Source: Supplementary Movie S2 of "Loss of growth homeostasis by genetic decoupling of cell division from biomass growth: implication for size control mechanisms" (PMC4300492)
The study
The authors alter glucose transporters and glucose sensors in budding yeast (Saccharomyces cerevisiae), so that glucose entering the cell can be changed separately from glucose outside it, and follow the size and division of single cells in a microfluidic device.

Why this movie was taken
It compares two strains in the same medium. Both lack all their own glucose transporters and carry only HXT4, an intermediate-affinity transporter switched on by doxycycline (2.5 µg/ml). Left, "With Sensors": the glucose receptors Snf3 and Rgt2 are present. Right, "Sensorless": both are deleted. Cells were grown in maltose to log phase with doxycycline, then moved to the device in 2% glucose at 30°C. The images are greyscale, apparently transmitted light, with no marker described for this movie; 60× air objective. One image every 10 min; the printed clock runs from 0:00h to 24:50h. No scale bar.

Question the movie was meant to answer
How do cell growth, size and division in 2% glucose compare between cells with and without Snf3 and Rgt2?

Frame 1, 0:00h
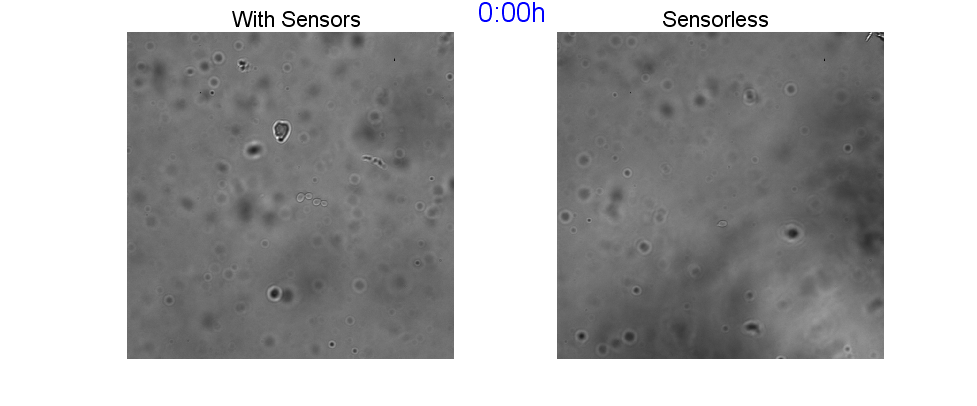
Each of these yeast cells must now live on the glucose that a single transporter, Hxt4, can bring in. In normal cells, Snf3 and Rgt2 sit in the plasma membrane, bind external glucose and trigger loss of the corepressors Mth1 and Std1, which frees the HXT genes from Rgt1 repression. Here the native transporters are gone and doxycycline drives HXT4, so the usual sensor-to-transporter route is largely bypassed. What remains to test is whether sensing itself alters how fast a cell enlarges and the size at which it passes Start, buds and divides. Hxt4 protein could still differ between the strains, since glucose signals can affect transporter turnover, and this movie has no marker to check that.

The cells come from maltose, which enters by its own permease and is split into glucose inside, so they are probably just beginning to adjust. With sensors, a short row of about four small, rounded cells lies near the centre, probably mothers with buds or recent daughters. The sensorless field has one small, slightly elongated cell, possibly budded. The dark or ringed bodies elsewhere are probably debris or out of focus. Starting numbers differ, so growth must be judged relative to each founder.

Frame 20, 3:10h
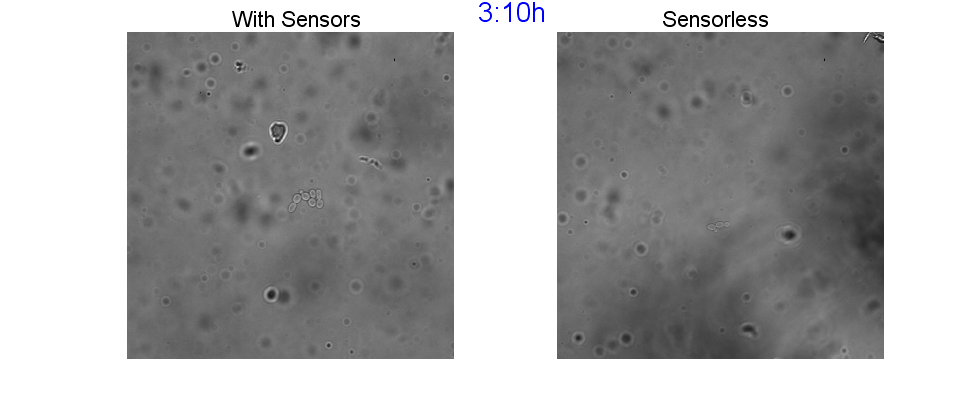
Both strains are now growing and dividing on glucose brought in by Hxt4, so Snf3 and Rgt2 are not required to start the cycle here. The sensorless founder was already just budding at the start: a nub at one end is a clear round bud by 0:40h and a large one by about 2:10h. A second bud emerges at the opposite pole by 2:20h, roughly two hours after the first. By 3:00h to 3:10h the first daughter seems to have a tiny bud too. A daughter budding later than its mother fits the known asymmetry of Start: a newborn daughter must first enlarge until Cln3-Cdk1 relieves Whi5's block on the G1/S genes.

The sensor-bearing cells enlarge without budding for about 1.5 h, as expected for cells completing G1, then bud almost together from about 1:40h and reach some eight or nine bodies from about four. Relative to founders, the sensorless strain shows no deficit yet, but one lineage is too few to compare rates or sizes.

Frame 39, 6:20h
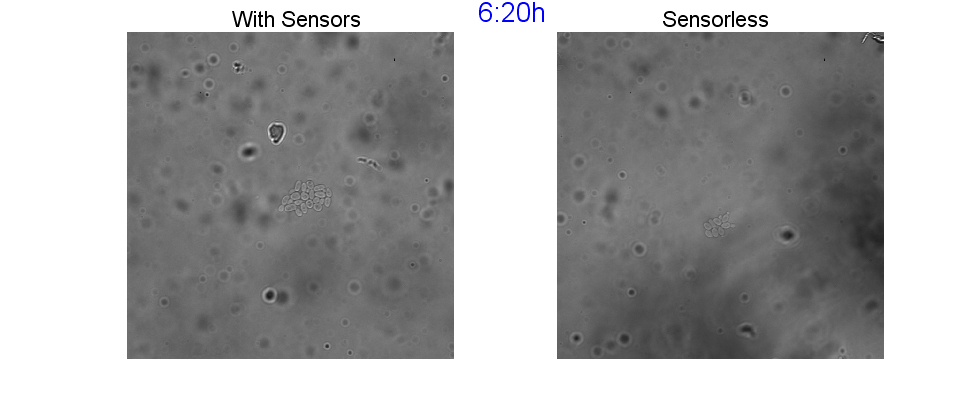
Both strains are now proliferating steadily, and relative to its numbers at 3:10h the sensorless lineage at least keeps pace. It goes from three cells and a tiny bud to about twelve bodies, buds included, a threefold rise, while the sensor-bearing colony goes from eight or nine to about 24. That is a doubling roughly every two hours for the sensorless lineage and slightly longer for the sensor-bearing colony. A likely reason for the similarity is that 2% glucose is about 110 mM, well above the 5–10 mM Km given for medium-affinity carriers such as Hxt4 (PMC3247754). Uptake would then depend mainly on how much Hxt4 doxycycline provides, with Snf3 and Rgt2 adding little.

The sensorless first daughter's tiny bud of 3:10h is nearly full-sized by 4:40h. The founder carries a new bud by 4:10h, a little under two hours after its last. Several more buds appear between 4:40h and 5:20h, as expected while a single founder's descendants remain partly in step. Cell sizes overlap too much to separate the strains, and with so few cells a modest rate difference would be missed.

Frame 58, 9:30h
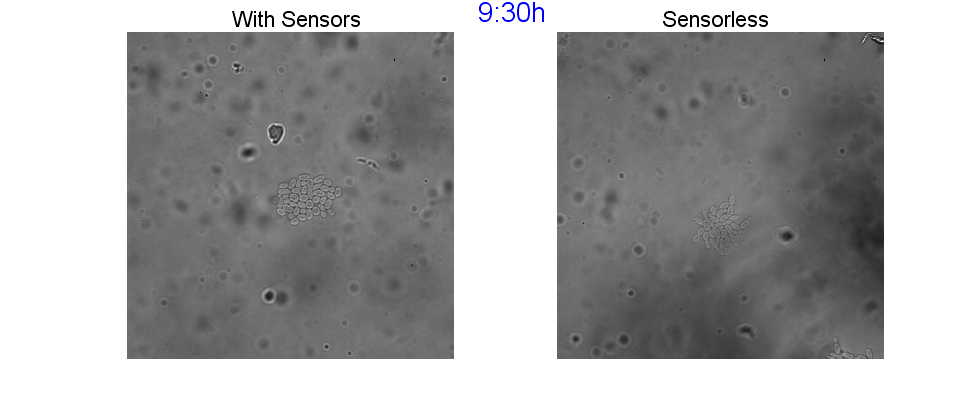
The strains begin to part: sensorless cells divide faster than sensor-bearing cells, and their shape differs. The sensorless lineage goes from about twelve bodies to about forty, a doubling in roughly 1.9 h, while the sensor-bearing colony only about doubles, from 24 to about 45, and its area now doubles in roughly 3.5 h. With one founder, partial synchrony could still exaggerate the difference.

Many sensorless cells have become narrow and elongated, and they radiate outward in a loose, branching cluster. The elongation becomes clear from about 8:30h, and a second sensorless group growing in at the field edge also has elongated cells, so this is probably not a quirk of one lineage. The sensor-bearing colony includes some long cells too, but most are ovoid and pack into a compact sheet.

Long buds mean growth stays focused at the bud tip for longer before switching to uniform expansion. In other work, delayed Clb-Cdk1 activation, or filamentous growth promoted by Snf1 when glucose is perceived as scarce, does this. Without Snf3 and Rgt2, Mth1 and Std1 should persist, and Std1 can activate Snf1, so a false low-glucose state is a plausible guess.

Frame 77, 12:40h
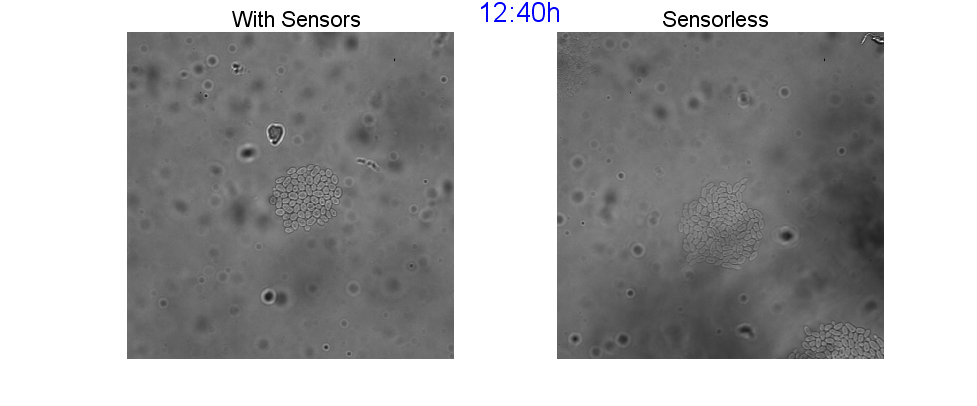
The gap in proliferation widens: sensorless cells keep dividing fast, while sensor-bearing cells slow down further. The sensorless lineage goes from about forty bodies to some 125, roughly tripling its area and filling its gaps into a continuous sheet. The second sensorless group expands strongly too, and a third has entered at the far corner. The sensor-bearing colony reaches only about 70 from about 45, with its area doubling in roughly 5 h, though a few small buds at its edge show that cycling continues. This persistent gap makes lineage synchrony less likely as an explanation.

Crowding is a poor explanation, since the slower colony is smaller. Perhaps Snf3/Rgt2 signalling holds growth down when Hxt4 is the only route in, either by setting cell physiology for more glucose than arrives or by promoting Hxt4 turnover. Chance differences in Hxt4 expression remain possible.

Most sensorless cells are still nearly twice as long as wide, inside the sheet as well as at its margin; the sheet has filled in without the cells rounding up. Sensor-bearing cells are rounder, typically about 1.4 to 1.5 times as long as wide. If a false low-glucose state exists, it is not arresting division.

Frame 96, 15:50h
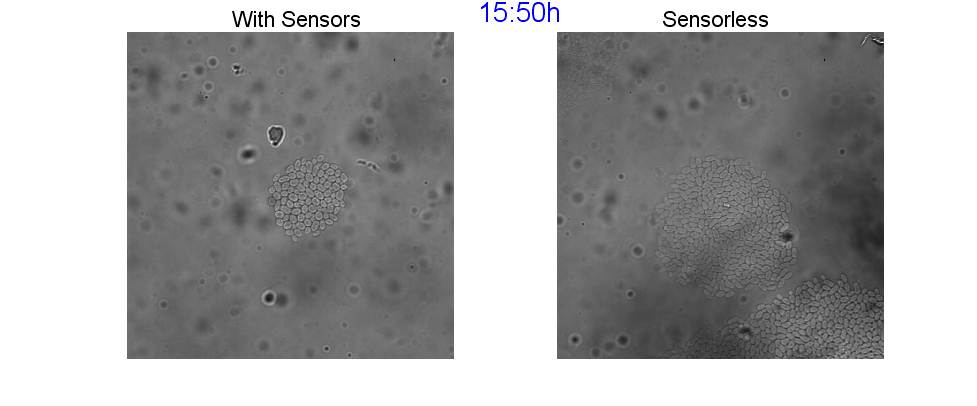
The sensor-bearing cells are slowing further, while the sensorless cells still divide rapidly in the same medium. The sensor-bearing colony enlarges only about 1.35-fold, to roughly 90 bodies, with a few buds at its rim. The main sensorless colony covers some 2.5 to 2.7 times its earlier area, a doubling time of about 2.2 to 2.4 h if cell size is steady. Its neighbour nearly reaches it, and the third group also spreads in from the far corner, so fast growth is not one lineage's luck.

The sensor-bearing cells began at a similar pace and have slowed over several generations. That could reflect dilution of something inherited from maltose growth, or a gradual loss of Hxt4, perhaps through Snf3/Rgt2-dependent turnover; neither is visible here.

The sensorless projections have filled in, but the cells have not rounded up: most remain about 1.8 to 1.9 times as long as wide, against about 1.4 for sensor-bearing cells. Elongation thus lasts through several rapid generations, so it does not mark failing division. The sensor-bearing cells have become wider as they slowed, and their outlines are now roughly 15% larger in area, with the caution that crowding blurs borders.

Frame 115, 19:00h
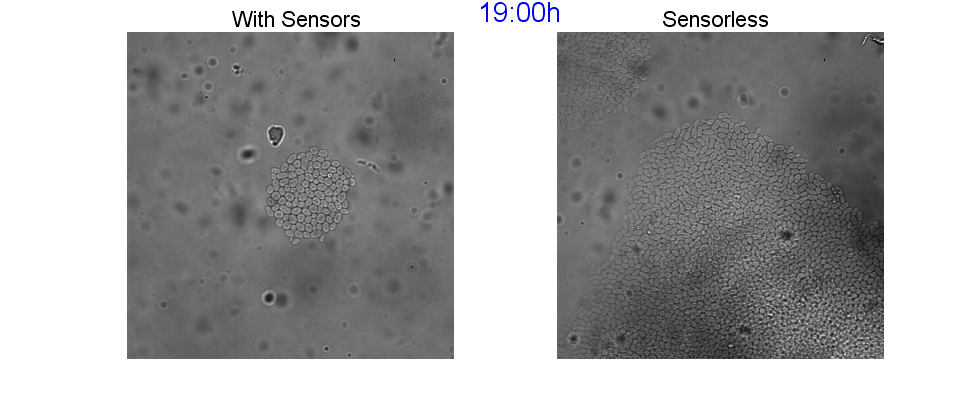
The sensor-bearing cells keep growing, but ever more slowly. Their colony expands about 1.25-fold, to some 110 bodies, with a few small buds at its rim. It adds about as much area as in each of the two previous intervals although it holds more cells, so growth per cell is still falling; the mean doubling time is now near 10 h. This is a gradual slowdown, not a sudden arrest, after almost five generations. Dilution of a maltose-era reserve or a falling Hxt4 level could both produce that. Open space surrounds them, so crowding still cannot explain it.

The sensorless colonies fuse by about 16:20h, and their sheet more than doubles its visible area while the corner group becomes a distinct colony. Cells cross the field edges, so lineage doubling times can no longer be read. Where the colonies merged, cell outlines become grainy from about 18:00h, probably as growth squeezes or stacks cells; their apparent smallness there is unreliable. At the free margin, sensorless cells are still about 1.9 times as long as wide, narrower than the rounder, plumper sensor-bearing cells, which suggests that slow division there does not come with small size.

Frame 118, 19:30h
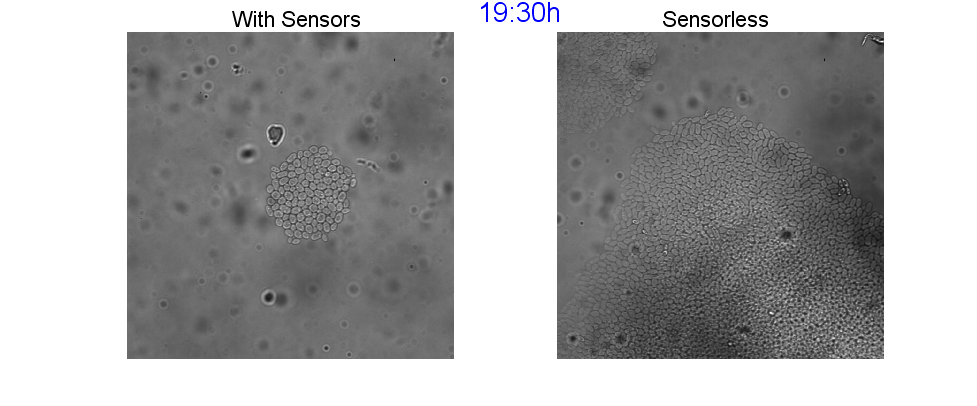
Neither strain changes course in this half hour: the sensor-bearing cells still creep forward and the sensorless cells still expand quickly. At its recent pace, the sensor-bearing colony doubles in roughly 10 h, so only about 3 to 4% growth is expected here. Its outline barely moves, but a small bud becomes clearer on a cell at the upper rim and another at the lower rim seems to enlarge. Some cells are therefore still passing Start and directing growth into buds, which supports slow cycling over arrest.

The free sensorless margin advances by about one cell length, as does the edge of the corner colony. Edge speed exaggerates the contrast, because many dividing cells behind the margin push it outward and the larger colony has more of them. Even so, a sensor-bearing colony this size would have widened noticeably at the earlier sensorless doubling time. This interval cannot separate lower Hxt4 from altered glucose signalling.

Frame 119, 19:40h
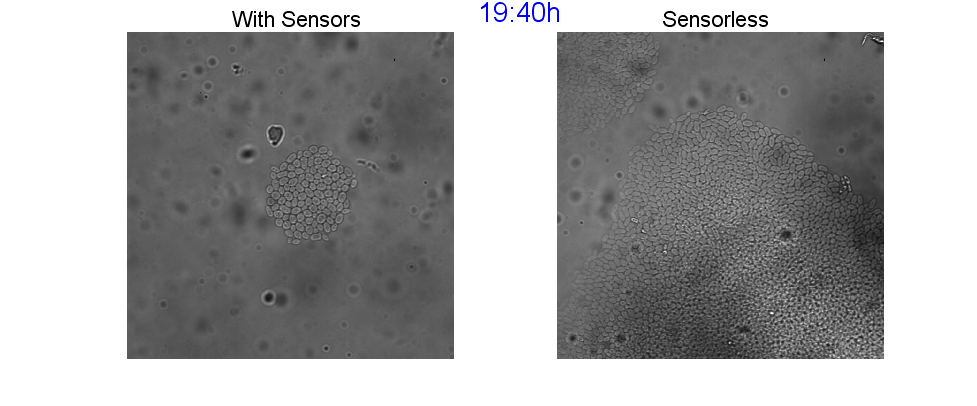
Neither strain visibly changes course in these ten minutes. The sensor-bearing cells keep their neighbours, shapes and rim buds, with no new bud or separation that I can identify. At a doubling time near 10 h, the colony should grow only about 1%, too little to see, so this stillness does not mean arrest. A yeast bud typically takes an hour or more to mature, so ten minutes samples only a small part of even a fast cycle.

The free sensorless margin and the corner colony creep outward by a fraction of a cell length. That fits continued fast growth, in which each dividing cell adds a little volume and the sheet passes the push to its edge. The step is small enough that focus could contribute. The slight overall dimming of the sensor-bearing field affects background and cells alike, so it is illumination, not a change in the cells.

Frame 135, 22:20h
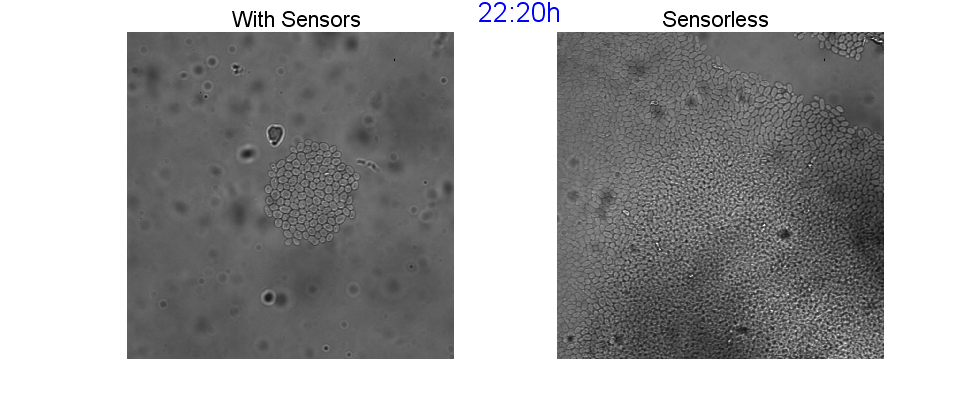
The sensor-bearing cells keep budding and enlarging, though still more slowly, while the sensorless population expands fast. The sensor-bearing colony gains about 14% in area over 2 h 40 min, against roughly 20% expected from a 10 h doubling time; its doubling time is now near 14 h. Several new bodies emerge along the upper rim and grow to the size of small cells, and those at the lower rim enlarge too, so cells are still passing Start and completing buds. Inner cells also drift apart, so expansion is not confined to the rim. Cells show no obvious shrinkage or lysis, which favours a growing shortage of glucose entry or a regulatory brake over death.

The sensorless sheet advances several cell lengths, touches the corner colony by about 20:30h and has joined it by about 21:10h; another group enters at the opposite corner by 21:30h. The grainy zone spreads outward, probably as inner cells are squeezed or stacked by continued growth. Progressive Hxt4 loss only when sensors are present would fit the contrast, but remains a guess without a transporter marker.

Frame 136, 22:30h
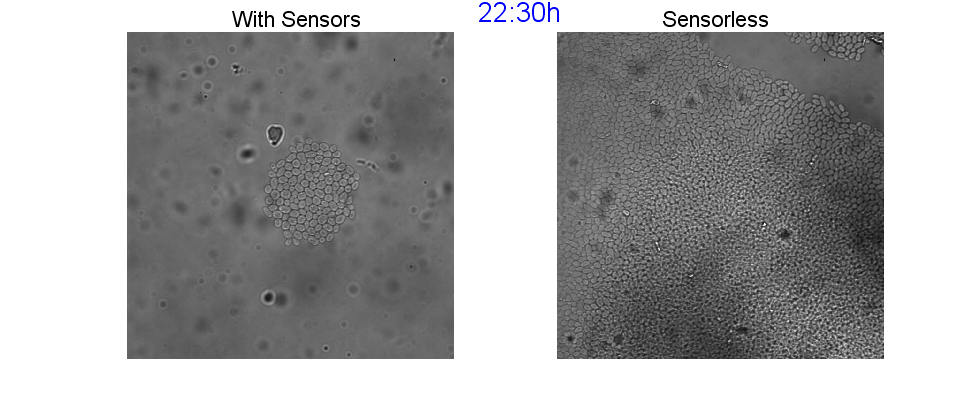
Neither strain changes course in these ten minutes. The sensor-bearing cells keep their neighbours, outlines and small rim cells, and I can identify no clear new bud or separation. At the pace of the last interval, about 14% in 2 h 40 min, their colony would grow only some 0.8% here, so this frame alone cannot tell slow growth from a full stop. The cells stay intact and turgid-looking, which still favours restricted growth over death.

The colony mixes plump cells with much smaller bodies wedged between them. Some are probably buds or young daughters. If growth is limiting, such daughters would take very long to reach the size needed for Start, but outlines alone cannot show their cell-cycle stage.

The free sensorless margin and the group entering at the opposite corner edge slightly toward each other, consistent with continued division, though the step is close to what a focus shift could produce.

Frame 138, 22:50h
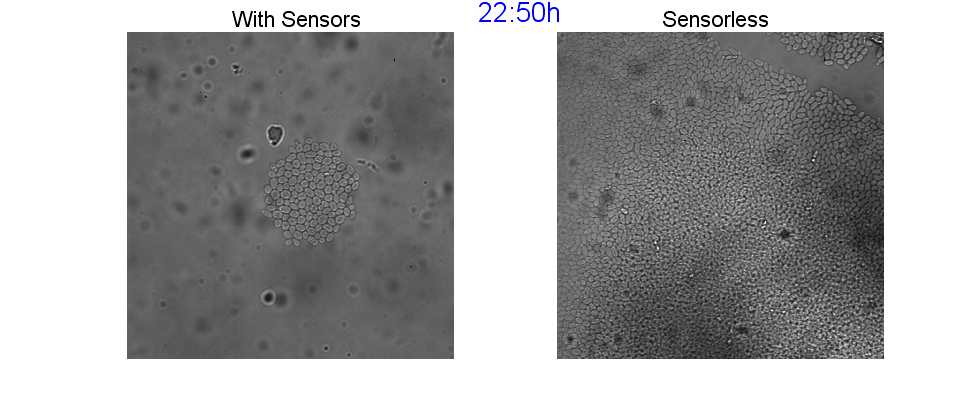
The sensorless cells keep growing fast, while the sensor-bearing cells grow slowly but start another bud. The free sensorless margin and the group entering at the opposite corner approach each other in both ten-minute steps, narrowing the gap between them by roughly a cell length. A steady approach from both sides favours real expansion over the focus shift I allowed for at 22:30h. If these cells still doubled every 2.2 h or so, they would add about 11% in twenty minutes.

The sensor-bearing cells keep their neighbours and shapes, and I see no clear separation or lysis. One tiny body, very probably a bud, appears on the upper rim by 22:40h where none was visible at 22:30h, and is more distinct at 22:50h. At least one cell has therefore probably just passed Start, so the brake, whether scarce glucose entry or altered signalling, is slowing division without blocking it in every cell. One bud does not show that the colony as a whole is growing faster.

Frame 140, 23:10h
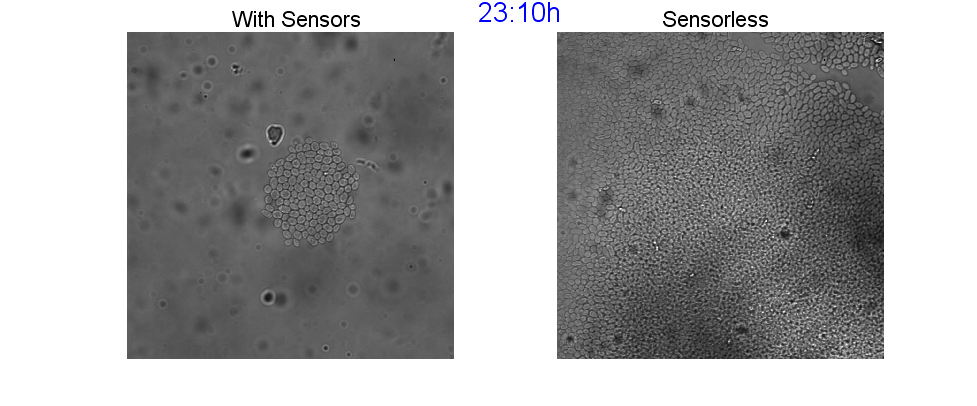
The sensorless cells keep expanding fast enough to nearly use up their open space, while the sensor-bearing cells grow only slowly. The main sensorless sheet and the group from the opposite corner meet, or very nearly meet, by 23:10h, leaving two wedges of free medium where a continuous channel lay twenty minutes earlier. The sensorless cells at the margin are still pushing outward beside a dense, glucose-consuming population. Depletion of external glucose is therefore a poor explanation for the sparse colony's slowness, provided both chambers get the same flow. The limit more likely lies within the sensor-bearing cells, in glucose entry or regulation.

The sensor-bearing cells keep their neighbours and shapes. The tiny body at their upper rim stays attached and is visibly larger than at 22:50h, by roughly a sixth in diameter, which supports a growing bud. A cell that has passed Start can thus still direct material into its bud even though the colony as a whole expands slowly.

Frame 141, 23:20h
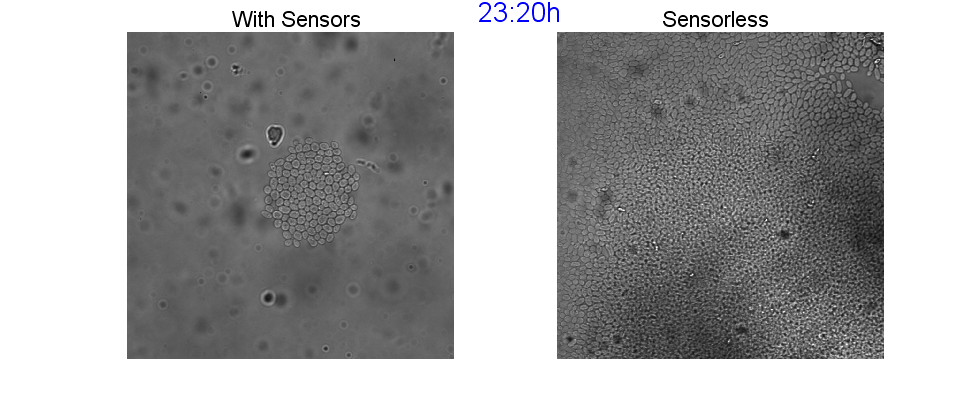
The sensorless cells are still adding volume fast enough to close most of the space left between their two populations. The sheets that met, or nearly met, at 23:10h are now clearly joined: the narrower wedge of free medium has filled with cells, and the wider one has shrunk to a small pocket. At a 2.2 h doubling time, cells would add about 5% in ten minutes. Across a sheet hundreds of cells strong, that small gain adds up to roughly a cell length of movement at the edge, so the closure needs no burst of division. It is mainly cells being pushed in from behind, and the cells bordering the pocket remain distinct ovals.

The sensor-bearing cells show no visible change in neighbours or outlines. The upper-rim bud hardly changes in these ten minutes, too short a step to judge its growth, but it remains larger than when it was first distinct at 22:50h, so nothing here suggests that it has stalled.

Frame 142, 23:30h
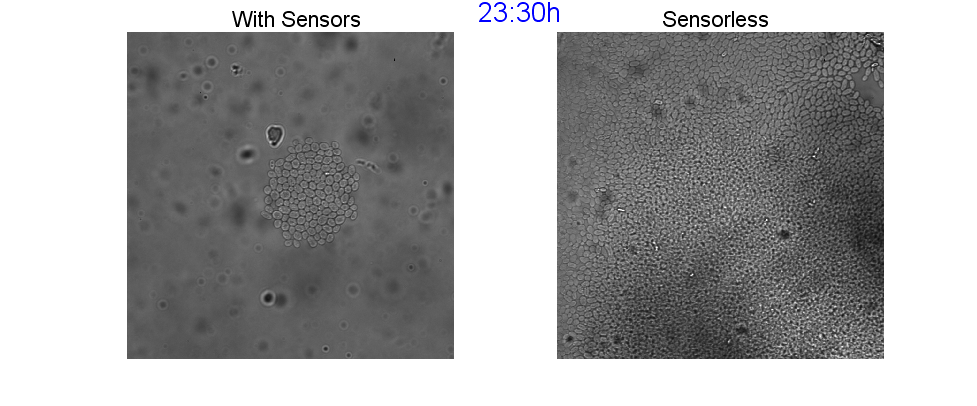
The sensorless cells are still growing into their last open space, while the sensor-bearing colony shows no measurable growth in ten minutes. Several elongated sensorless cells now project further into the remaining pocket, which shrinks again. They keep clear oval outlines, unlike the grainy, probably squeezed or stacked cells deeper in the sheet. Cells at this free edge have room to move as growth behind them adds volume, so the pocket's closure reports the whole population's expansion more than the division of its border cells.

The sensor-bearing cells keep their neighbours and shapes. The upper-rim bud stays attached and, over the 40 minutes since 22:50h, has widened by about a fifth, so it is growing steadily and supports ongoing cycling in at least one cell. A small, granular body on the flank of the upper rim tilts upright; this is probably a loosely held cell shifting, not dividing.

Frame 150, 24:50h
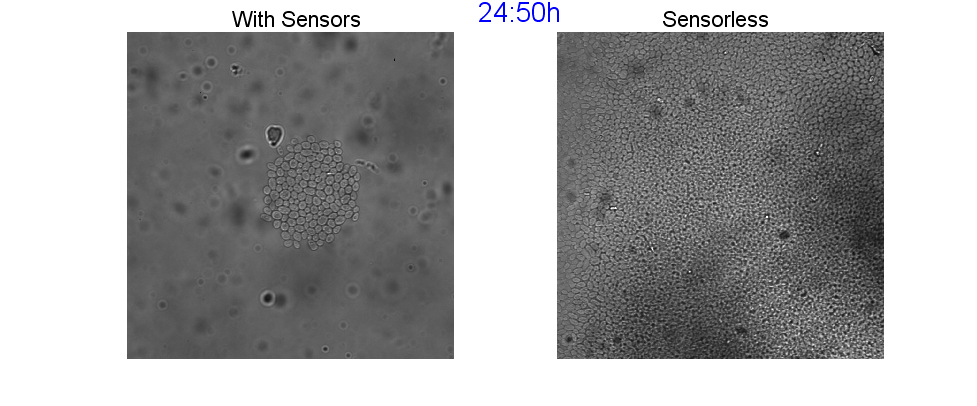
The sensorless cells use up their last open space, while the sensor-bearing cells finish the movie growing slowly. The remaining pocket shrinks to a sliver by 23:40h and is closed by 24:00h. After that, outward expansion can no longer report sensorless growth, and any added volume must go beyond the field or into squeezing and stacking, as the extensive grainy zone suggests.

Over these 80 minutes the sensor-bearing colony's upper and lower rims shift outward by a few percent in area, in line with a doubling time near 15 h, and it now holds some 140 bodies. The upper-rim bud keeps enlarging to nearly the size of a small neighbouring cell. Slow growth and continued budding therefore fit better than a full stop. The granular body on the flank of the upper rim tilts, then comes loose by 24:40h, so its earlier movement was not division.

Overall, Snf3 and Rgt2 are dispensable for proliferation on Hxt4, and their presence accompanies slower division in rounder, wider cells. Whether they act through Hxt4 abundance or downstream signalling remains unresolved here.

